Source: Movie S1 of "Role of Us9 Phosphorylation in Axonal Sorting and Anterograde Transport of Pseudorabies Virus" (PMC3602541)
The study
Pseudorabies virus (PRV) infects neurons, and its membrane protein Us9 is involved in moving new virus particles along axons. The authors replace two serines of Us9 that can be phosphorylated (S51 and S53) with alanine, singly or together, and study Us9 and virus transport in cultured neurons.

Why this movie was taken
It is one of three live movies of serine mutants. Dissociated rat superior cervical ganglion neurons were infected with PRV 454, which carries the double mutation (S51,53A), and filmed about 8 hours after infection by widefield epifluorescence. Green is GFP fused to the mutant Us9; red is mRFP fused to the capsid protein Vp26, marking viral capsids. Three stacked panels: merge ("All") on top, red ("TRITC") in the middle, green ("GFP") at the bottom. Anterograde, away from the cell body, is to the right. Exposure 300 ms per channel; the printed clock runs from 0.02 to 3.00 min. Scale bar 20 µm.

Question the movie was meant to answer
With both serines replaced, do capsid and Us9 signals move in axons, in which direction, how often, and do they move together?

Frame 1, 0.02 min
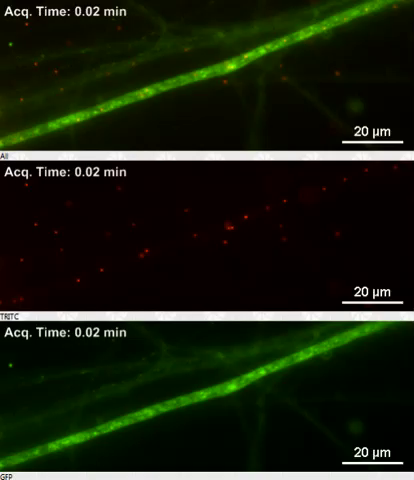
These are axons of infected sympathetic neurons, which normally act as two-way transport lines. Their microtubules point plus-end outward, so kinesins haul cargo away from the cell body and dynein brings it back. From other work, new PRV particles leave the cell body as enveloped virions inside transport vesicles, and Us9 in these membranes helps recruit the kinesin-3 motor KIF1A. Here both phosphorylatable serines, S51 and S53, are alanine, so the movie asks whether Us9 that cannot be phosphorylated at these sites still supports axonal transport, and whether capsids travel with it.

About 8 hours after infection, mutant Us9 is already abundant in one thick process, about 4 µm wide and probably a bundle of axons, so the double mutation has not kept Us9 out. GFP-Us9 fills it as a continuous signal with brighter grains, probably membrane vesicles over a dense or out-of-focus membrane pool; thinner neighbours carry much less. mRFP-Vp26 capsids lie along the same bundle as roughly a dozen or more separate dots, with a cluster at the slight bend coinciding with bright Us9. Elsewhere, overlap is hard to judge against so much Us9. Capsids outside the bundle may lie in faint neurites or be leftover inoculum. One frame cannot show which particles are moving, or in which direction.

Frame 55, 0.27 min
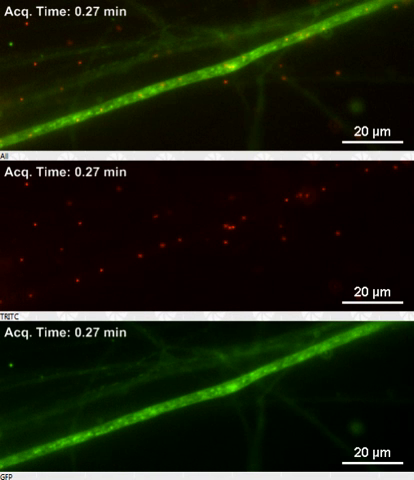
Capsids in these axons are now moving in both directions, so losing both serines has not abolished capsid motility. The longest run is in a thin neurite: one capsid travels nearly 40 µm anterograde in about 12 s, near 3 µm/s, and passes two others on the way. That speed needs a fast kinesin, although no motor is labelled. In the same neurite a second capsid advances about 10 µm and a third runs back about 6 µm, and in the next neurite one creeps outward about 7 µm. These are cargo inside axons, not leftover inoculum.

In the thick bundle, the distal capsid of a close pair lingers, then runs about 4 µm anterograde in a few seconds. Beyond the bend, two capsids move outward about 10 µm each, while another, farther out, starts a fast retrograde run. At the bend itself, one capsid appears to leave outward as another arrives from beyond, although identities blur where they cross. Many others stay still and may be paused or tethered.

The fast neurite capsid carries no detectable mutant-Us9 punctum, which could mean little Us9 on the particle or too weak a signal. Direction is judged for the field as a whole; an axon lying the other way would reverse these labels.

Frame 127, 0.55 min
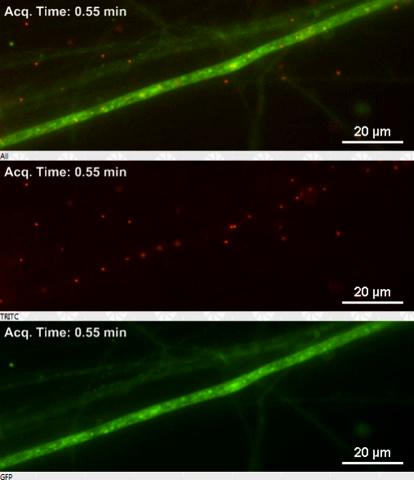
Capsids in the bundle switch from pausing to sustained retrograde runs, which suggests dynein winning control of these particles, although no motor is labelled. The proximal capsid of the cluster at the bend stays put at first, then leaves and travels about 16 µm toward the cell body at roughly 1 µm/s. So at least this one was paused, not permanently tethered; its two neighbours stay behind. A second capsid, further proximal, also waits and then runs retrograde at 1–2 µm/s over a similar distance, passing a nearly stationary one, although identities are uncertain where it meets others. A third, beyond the bend, continues its earlier run with another 7 µm or so, then stops. In other work on this virus, newly made particles moved almost only outward in axons (PMC7010296), so these could be incoming capsids, a mutant effect, or axons lying the other way in the bundle.

In the thin neurites, one capsid advances about 8 µm anterograde, slowing as it goes, while another covers about 11 µm retrograde, mostly in a fast initial burst. Anterograde movement therefore still occurs with both serines replaced. Neither has a clear mutant-Us9 punctum, and the 16 µm retrograde run in the bundle shows no Us9 grain travelling with it, although a dim one could be missed.

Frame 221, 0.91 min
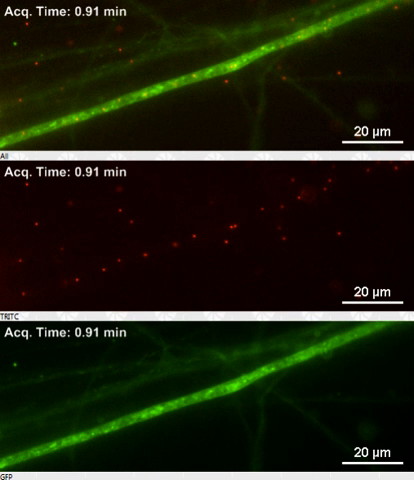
Anterograde transport now dominates the visible movement in the bundle, after the retrograde runs just before, so the double mutant still permits outward capsid runs. A capsid proximal to the bend creeps forward, meets a nearly stationary one and apparently passes it, covering about 12 µm in all, with its fastest stretch near 1.5 µm/s. That speed fits a kinesin, and the pause does not look like a blocked track, although identities blur where the two overlap. Nearer the cell body, two capsids wait, then burst outward about 8 µm each.

Beyond the bend, one capsid creeps outward about 5–6 µm at roughly 0.25 µm/s, and a brighter mutant-Us9 grain stays within about half a micrometre of it nearly throughout. This is the first good case for capsid and Us9 moving together, probably on one virion-carrying vesicle, although a Us9 vesicle moving alongside could look the same.

The capsid that had just run retrograde goes back another 4 µm, returns, then drifts back again, as expected if opposing motors share a cargo. The pair at the bend has hardly moved for nearly a minute and may be tethered.

In the thin neurites, one capsid advances about 5 µm, slowing to a near stop, and a dim one runs outward about 11 µm, both without a clear mutant-Us9 partner.

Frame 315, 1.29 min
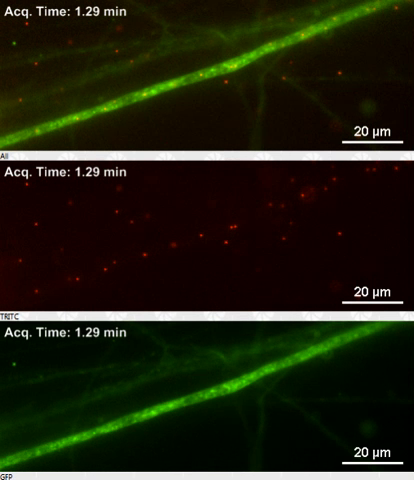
Capsid transport now consists mostly of short hops and pauses, rather than the long runs at about 1 µm/s seen earlier. In the bundle, the small net movements are mainly anterograde. A capsid proximal to the bend advances about 2 µm, mostly early, then stops. The slow one beyond the bend creeps outward about 3 µm more and settles, with a mutant-Us9 grain still within about half a micrometre of it, which strengthens the case that the two travel together. One nearest the cell body waits, then moves about 4 µm. Another drifts back 1–2 µm, and many neighbours stay still, so sample drift cannot explain these movements. Brief motor engagement, opposing motors or local obstacles could each produce such stop-and-go travel; the movie cannot tell which.

The pair at the bend has not moved for over a minute, which strengthens the case for tethering or long-term pausing. In thin neurites, one capsid slips back about 1 µm, then stalls. A faint one in a neurite beside the bundle beyond the bend, which had jittered in place, hops outward about 4 µm. Another appears abruptly and stays put, so it probably came into focus or settled from the medium. A lone mutant-Us9 punctum outside the bundle has no capsid partner and barely moves; it may be a capsid-free Us9 vesicle or debris.

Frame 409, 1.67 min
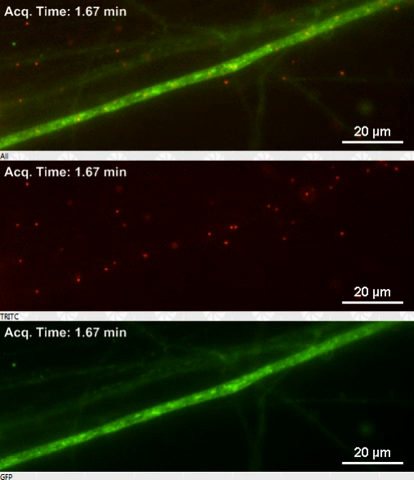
Stop-and-go transport continues in both directions: the double mutant's capsids still move, but most travel only a few micrometres before stopping. In the bundle, the capsid just proximal to the bend waits for about 14 s, then moves nearly 3 µm anterograde, mostly in the last 5 s at about 0.4 µm/s. Near the distal end, one of two close capsids appears to move ahead about 4 µm, leaving the other in place. Just beyond the bend, another slips back about 2 µm. Opposite movements beside still neighbours point to each particle's own motors or attachments, rather than bundle-wide flow.

In a thin neurite, one capsid makes a single quick retrograde hop of about 2 µm, then stalls. Another enters a neurite nearer the cell body and advances about 5 µm.

Mutant Us9 also moves in the thin neurites, where it is sparse enough to follow. One punctum runs outward about 6 µm near 0.5 µm/s, ahead of the entering capsid, and another drifts back about 4 µm. Neither coincides with a capsid, so they are probably Us9 vesicles without virions, and Us9 transport survives the double mutation in both directions. The pair at the bend and the lone mutant-Us9 punctum remain fixed, so that punctum looks more like debris or a stuck vesicle.

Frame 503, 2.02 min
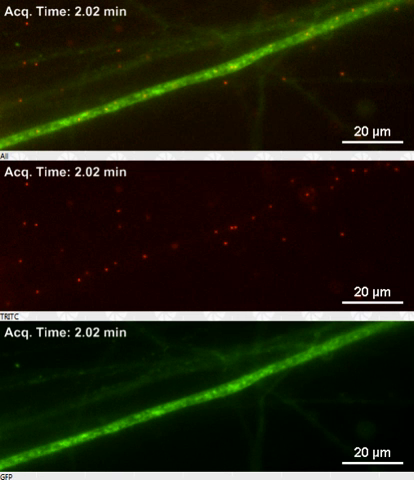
Capsids still travel both ways, and the bundle again supports longer retrograde runs, probably dynein-driven. One of the close pair beyond the bend moves about 8 µm toward the cell body and stalls, while a capsid remains near the pair's original position; which one left is uncertain. Farther out, another capsid runs back about 6 µm near 1 µm/s, rests roughly 10 s beside a stationary capsid, then bursts retrograde again, covering about 10 µm in all.

Anterograde movement in the bundle stays short. The capsid proximal to the bend finishes its earlier advance with a hop of about 2 µm within seconds, near 1 µm/s, then halts. Nearer the cell body, a dim capsid separates from a brighter one, creeps outward 2–3 µm, mostly in the first 10 s, then stops. Its partner stays put, so two particles sharing a spot need not share transport.

In thin neurites, one capsid advances about 2 µm and another slips back nearly as far. The faint one beside the bundle works outward about 8 µm in a series of forward and backward steps. A mutant-Us9 punctum with no capsid runs outward about 12 µm in another neurite and then halts, so Us9 membranes can move without virions. The lone punctum outside the bundle shifts about 1 µm outward, so it is not firmly stuck.

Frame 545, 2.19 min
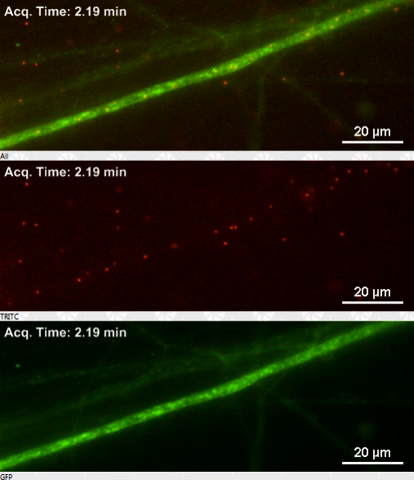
Capsid transport is nearly at rest over these 10 s, with no long run in either direction. The few small shifts that stand out in the bundle are retrograde. Near the distal end, a capsid along the bundle's edge slips back about 1 µm, and one just beyond the bend creeps back less than 1 µm. Both average about 0.1 µm/s or less, far below the roughly 1 µm/s runs seen earlier. Slow dynein-driven steps, opposing motors or tethered wobble could each explain this.

Most other bundle capsids, including the pair at the bend, hold position, as do most of those in thin neurites. The faint capsid beside the bundle is the exception: it shuttles forward and back by 2–3 µm with little net progress. Earlier capsids paused for similar times before running, so this lull does not show that transport has ended or that the mutation causes it.

The lone mutant-Us9 punctum barely moves and still lacks a capsid. Crowded Us9 in the bundle gives no new evidence for co-transport.

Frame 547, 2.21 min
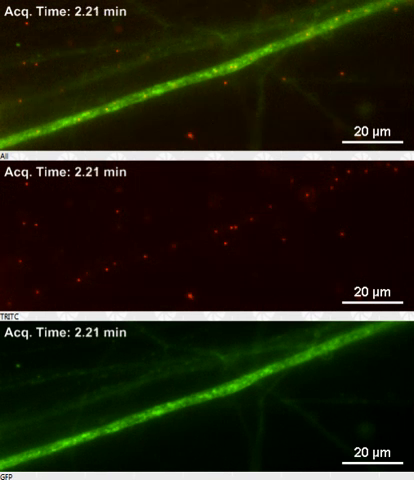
The axonal transport system itself does not visibly change in this roughly 1 s step. Capsids in the bundle, including the pair at the bend, and those in thin neurites hold position, so the lull continues. That is too short to say more, since even a 1 µm/s run would cover only about a micrometre.

The one new feature is a bright, irregular capsid-channel object that appears abruptly about 15–20 µm to the side of the bundle, on no visible neurite. Motor transport cannot explain it: even at the fastest run seen here, about 3 µm/s, a capsid would need at least 5 s to come from the bundle, and no track leads there. It is larger and brighter than single capsids and has no mutant-Us9 counterpart. It is probably a clump of capsids or fluorescent debris drifting into focus from the medium, or a one-frame camera event; whether it persists would help separate these. It should not be counted as transport or as evidence that capsids travel without Us9.

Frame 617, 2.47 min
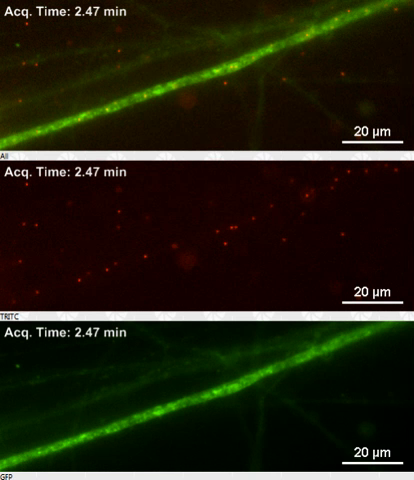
Capsid transport in the bundle stays nearly at rest for another 16 s or so, extending the lull there to almost half a minute, with no long run in either direction. A few capsids, including those just proximal to and beyond the bend, creep outward by only about half a micrometre, while the pair at the bend stays put. Slow motor steps or slack in a tether could explain this. Near the cell body, a dim capsid shifts perhaps 1–2 µm outward.

The thin neurites are not silent. The faint capsid beside the bundle beyond the bend, present since the start, slides back about 6 µm in roughly 7 s, then turns outward again. Such repeated reversals along one line fit diffusion along a thin neurite at least as well as motor runs. In another neurite, a mutant-Us9 punctum that had been paused moves on outward about 7 µm, again without a capsid.

The bright irregular object persists, so it was not a one-frame camera event. It blurs, sharpens and blurs again while wandering many micrometres, even across the bundle's outline, as expected of a clump of capsids or debris tumbling in the medium rather than motor cargo. The lone mutant-Us9 punctum outside the bundle holds position.

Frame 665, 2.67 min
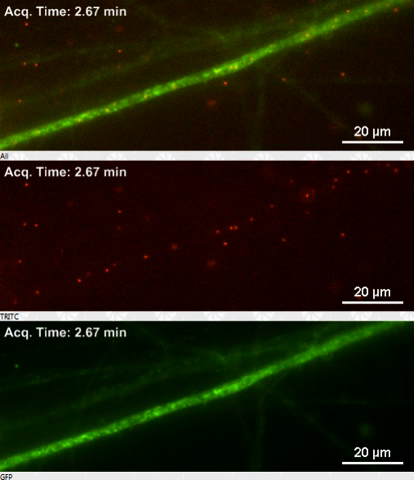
Capsid transport in the bundle remains almost at rest, so the lull there now lasts about 40 s, with no long run in either direction. The capsid just beyond the bend slips back about half a micrometre, while one or two near the distal end creep outward about as far. Such small, opposite shifts beside still neighbours could be slow motor steps or wobble on a tether. The pair at the bend and most capsids in thin neurites hold position. The faint one beside the bundle again wanders, out about 3 µm and partly back.

Mutant Us9 still moves: in a thin neurite nearer the cell body, a punctum without a capsid advances about 5 µm outward, mostly in the first half. So the lull in capsid runs is not a general stop of cargo movement, and these axons still support outward travel.

The capsid-channel clump zigzags off any visible neurite, at one point covering about 7 µm toward the bundle in little over a second, then turning back. It changes from diffuse to sharp and elongated, then fades, which strengthens the case for free tumbling in the medium. The lone mutant-Us9 punctum outside the bundle barely moves.

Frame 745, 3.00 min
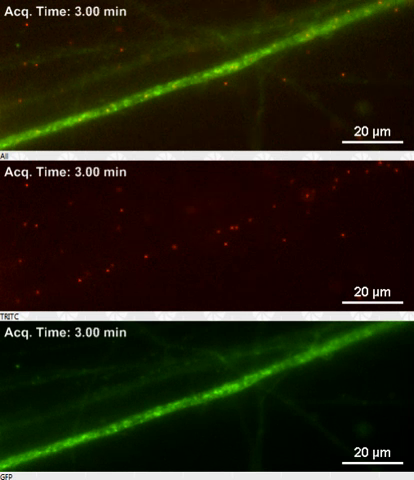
Capsid transport in the bundle stays nearly at rest to the end, so the lull there spans almost a minute. A dim capsid nearer the cell body and one just beyond the bend each slip back about 0.5–1 µm, while the next capsid outward advances about as far. A thin-neurite capsid also creeps outward by less than 1 µm, and the faint one beside the bundle keeps jittering back and forth by several micrometres. Most neighbours, including the pair at the bend, hold position. A capsid enters late from beyond the bundle's distal end and moves about 2 µm retrograde.

The mutant-Us9 punctum in the neurite nearer the cell body makes its fastest run yet, about 7 µm outward at roughly 1 µm/s, with no capsid. Motors and tracks therefore still work in at least this axon, so the lull could be chance pausing, exhaustion of mobile capsids or local light damage; without a wild-type comparison, it cannot be blamed on the mutation.

The tumbling clump drops out of view; a faint blur near the bundle at the end may be the same object.

Overall, the double mutant still permits movement of capsids and of Us9 in both directions. One slow capsid probably travelled with Us9, but most capsid runs showed no Us9 partner that could be resolved.

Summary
Sympathetic axons carry cargo both ways on microtubules, with kinesins moving it outward and dynein inward. In other work, Us9 in virion-carrying vesicle membranes helps recruit KIF1A for outward travel (PMC7010296), although another group argues that Us9 acts in assembly and sorting rather than in transport itself (PMC9866217). Here the S51,53A mutant Us9 already filled a thick process, probably an axon bundle, at 0.02 min, and Vp26-labelled capsids lay along it. By 0.27 min capsids ran both ways in the bundle and in thin neurites, mostly near 1 µm/s, with one neurite capsid covering nearly 40 µm outward at about 3 µm/s. Between 0.27 and 0.55 min capsids in the bundle ran up to about 16 µm retrograde. Anterograde runs of roughly 8 and 12 µm dominated the bundle by 0.91 min. Afterwards most capsids hopped and paused, with two further retrograde runs of about 8 and 10 µm by 2.02 min. From then until 3.00 min, bundle capsids mostly shifted about 2 µm or less, while a faint neurite capsid and a few Us9 puncta kept moving. The irregular capsid-channel clump first seen at 2.21 min tumbled free of any neurite and was not axonal cargo.

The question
The movie answers this largely. Capsids clearly move with both serines replaced. Roughly 18 runs of about 6 µm or more can be followed, about 12 anterograde and 6 or 7 retrograde, nearly all before 2.02 min. This is an estimate, because identities blurred where particles met, and any axon lying the other way would swap the labels. Mutant Us9 moves too: in thin neurites at least three puncta ran outward by 8–13 µm and one drifted back about 6 µm, all without capsids. Co-transport is probable for one capsid beyond the bend, which crept about 9 µm outward with a Us9 grain within about half a micrometre. The longest retrograde run in the bundle and the fast neurite run had no such partner, and most others could not be resolved against crowded Us9. Without wild type, the movie cannot show whether the mutation changes transport.

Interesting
First, two neighbouring capsids at the bend barely moved for three minutes, although a third left them and others moved nearby. They may be tethered, or held at a local obstacle or varicosity. The immobility is clear, the cause a guess. Longer imaging with microtubule, actin and synaptic markers would test it.

Second, fast capsid movement was commonest in the first half minute and then fell several-fold, ending in a lull in the bundle after about 2.02 min. The companion movie of the S51A single mutant shows a similar early drop, so it may reflect the start of illumination, or simply chance. Us9 puncta still ran at about 1 µm/s late on, so transport had not failed everywhere. Repeating with lower light, new fields and mitochondria as control cargo would separate these.

Third, a faint capsid in a thin neurite beside the bundle wandered more than 10 µm without settling on a direction. Its squared displacement grew in proportion to time along one line, with almost no sideways spread, as for one-dimensional diffusion at about 0.3 µm²/s. It is probably a capsid without engaged motors inside the neurite, or a virion sliding along its surface. Depolymerising microtubules, or adding a second envelope marker, could tell these apart.

